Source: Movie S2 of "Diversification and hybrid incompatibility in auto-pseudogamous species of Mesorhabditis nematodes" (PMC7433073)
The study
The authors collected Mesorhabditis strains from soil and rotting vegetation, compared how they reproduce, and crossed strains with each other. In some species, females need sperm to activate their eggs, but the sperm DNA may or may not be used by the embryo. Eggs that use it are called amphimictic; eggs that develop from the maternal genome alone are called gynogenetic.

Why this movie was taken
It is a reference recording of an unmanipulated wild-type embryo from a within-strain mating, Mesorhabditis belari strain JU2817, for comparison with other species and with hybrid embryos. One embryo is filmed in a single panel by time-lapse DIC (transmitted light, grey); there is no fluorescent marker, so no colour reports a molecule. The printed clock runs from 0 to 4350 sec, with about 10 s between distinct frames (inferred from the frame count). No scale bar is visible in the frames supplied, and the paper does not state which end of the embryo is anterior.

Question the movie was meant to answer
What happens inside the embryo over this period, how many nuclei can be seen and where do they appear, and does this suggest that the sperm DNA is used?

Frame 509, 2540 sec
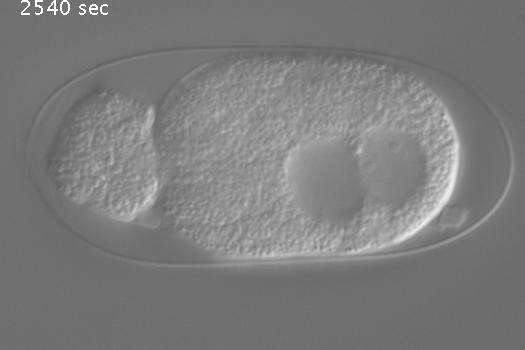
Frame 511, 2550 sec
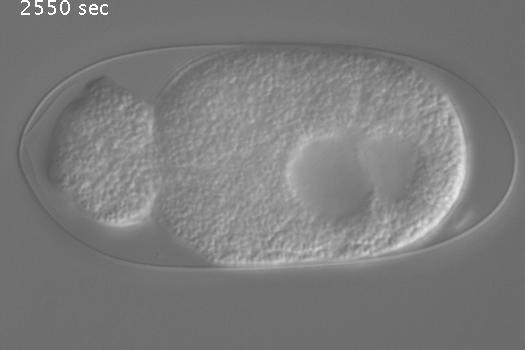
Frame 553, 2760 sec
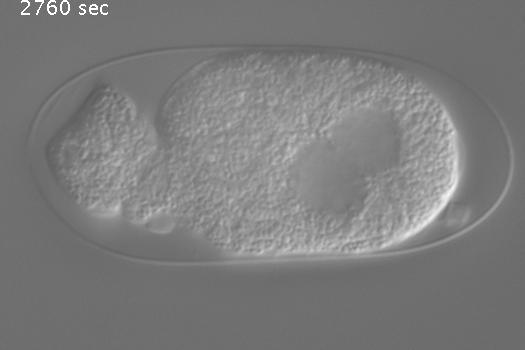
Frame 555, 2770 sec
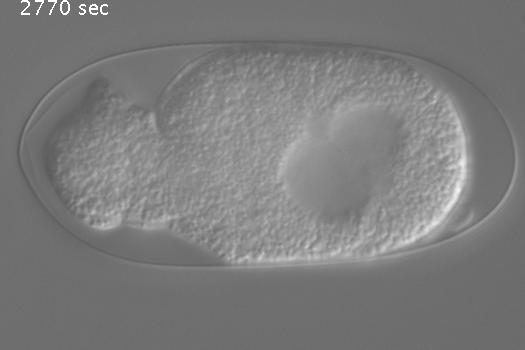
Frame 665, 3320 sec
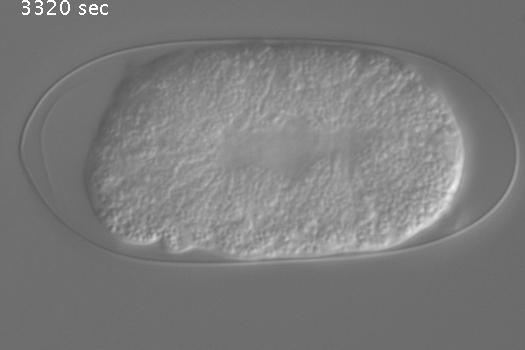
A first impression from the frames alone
The complex rotates first and centres mostly after the nuclear outlines are lost. Seen: the pronuclear pair turns until its border lies along the long axis (about 2550 to 2850 sec) while staying in the posterior half, roughly 65% of shell length from the anterior at 2860 sec. The outlines disappear around 2880 to 2920 sec. The clear zone is still well posterior at 2980 sec, moves forward at 3100 and 3230 sec, and is near mid-shell by 3320 sec, so most of the centring happens as a spindle is forming. Established knowledge: in C. elegans, centration and rotation largely overlap and are essentially finished before nuclear envelope breakdown. Inference: the centring machinery (cortical or cytoplasmic dynein acting on astral microtubules) may be delayed relative to the cell cycle here. Alternatively, centring may wait for the anterior lobe to be reabsorbed, because the two movements overlap in time. The notes mention the displacement but not this reversed order.

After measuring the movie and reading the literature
Paired nuclei turn first, then mostly centre
In one fertilised worm egg the two joined parental nuclei finish turning while still near the rear, and about two thirds or more of their move to the middle comes after their outlines disappear; three related embryos also finish centring late, but to a smaller extent.

First, what could not be tested: no envelope, tubulin or dynein marker exists, there is one embryo per condition, and the furrow cannot be relaxed. Cause is therefore inference, and "after breakdown" means after the DIC outlines vanish.

When the two pronuclei of this amphimictic Mesorhabditis belari egg have met near the rear, they must turn and move to the middle. The first reader said turning comes first and most centring follows loss of the outlines. In this embryo (1 of 1) tracking agrees. The pair turns about 90 degrees between roughly 2500 and 2870 s and reaches the long axis (y 175 to 151 px, final 149). Over that time it moves forward only from 353 to 343 px, then on to 286 px by about 3300 s. The line between the nuclei is last seen at 2880 s and is gone by 2920 s. Dates from 2860 to 2960 s leave 86 to 66% of the travel, at about four times the earlier speed.

Some measurements weaken this. If mitosis is dated by elongation of the clear zone, 62% or, on the strictest threshold, 48% remains. The texture change is small, and a focus jump at 2910 s blurs the date.

The other wild-type embryos (3 of 3) also lose their outlines off-centre and keep moving, but none shows a clear majority afterwards: 39-61%, 39-63% and 24-36%. A common texture clock failed in them, and in M. simplex gynogenetic S3 it would place the change after centring. Species, amphimixis and individual variation cannot be separated.

Waiting for lobe reabsorption fails as a genus rule: in two of two M. simplex embryos the nucleus centres while the lobe is pinched, and in the one hybrid filmed the lobe broadens with little centring. It is not excluded in M. belari, where the two overlap. Late aster-based centring fits better, and the paper reports that hybrids without asters form no spindle.

The source paper does not describe or plot this timing. The kind of event is known. Valfort et al. found nuclei off-centre at mitotic onset in many nematode strains, and a later paper cites breakdown at the centre in 30 of 34 species; the original survey could not be opened. What remains is a modest new case of known variation, needing several embryos with tubulin and envelope markers.

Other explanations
1) Centring waits for the anterior lobe to be reabsorbed. For: the two overlap in Movie S2 (anterior edge 49 px at 2870 s, 96 at 3170), and in S1 the lobe broadens before the late movement. Against: in both M. simplex embryos (2 of 2) the complex moves while the lobe is still pinched: S3 336 to about 253 px by 2600 s, S4 360 to 274 px by 2210 s; in hybrid S6 (1 of 1) the lobe broadens from about 1400 s with little centring. M. belari itself is not excluded: about 15% there, under 5% as a genus rule. The perturbation test (relaxing the furrow) cannot be run.
2) Passive carriage by cytoplasm as the lobe empties. For: timing in this movie. Against: material refilling the trunk would be expected to push rearward, and S3 and S4 move without it. About 5%.
3) Misdated envelope loss. For: DIC only; focus jump at 2910 s; weak texture change; later dates by elongation lower the share to 48-62%. Against: the inter-nuclear line goes within 2880-2920 s. About 15% that true breakdown is late enough to remove "most".
4) Individual variation or an amphimictic delay. For: only this embryo has a clear majority. Against amphimixis: S4 overlaps S1. Not testable with one embryo per condition; may coexist with the best reading.

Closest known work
Nearest opened: PMC5794175 (Valfort et al. 2018, Delattre laboratory, 42 nematode species). Same: many strains have nuclei off-centre posteriorly or anteriorly at onset of mitosis, tracked from envelope breakdown. Different: in its named non-centring examples (C. japonica, C. sp. 2) the spindle is already posterior at anaphase onset, whereas here it reaches the centre. A word search found no Mesorhabditis passage; its supplementary tables, figures and videos were not examined, so late-centring species may be in them.
PMC13712525 (opened; C. inopinata): cites Brauchle et al. 2009 for breakdown at the embryo centre in 30 of 34 and 90-degree rotation in 31 of 34 rhabditid species, so exceptions were known.
PMC2763944 (Brauchle et al. 2009): tried, not in the open collection; whether Mesorhabditis is among the exceptions is unknown.
PMC5552355 (passages): C. elegans dynactin mutants with defective centration plotted against breakdown; a perturbation.
PMC7511230 (passages): nematode spindle model, no Mesorhabditis passage.
Left as new: the time course in a Mesorhabditis embryo, rotation and transverse centring before outline loss and long-axis centring largely after.

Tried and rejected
A common texture clock for envelope loss failed across movies because texture follows focus. Elongation is a poor substitute in M. simplex because flanking clear zones merge with a still-round nucleus. A whole-cell texture mask merged with the shell and was dropped. Edge profiles sometimes caught a pronucleus or the neck, so the rear edge was set at 470 px for cell fractions. The tracker followed one pronucleus before 2420 s and at 2480 s, so displacement is used only from 2540 s. Cell edges in S1, S3 and S4 were unreliable; image x only. Hybrid tracking failed in many frames and is used with direct viewing. Searches for Mesorhabditis first division returned only the source paper as relevant.

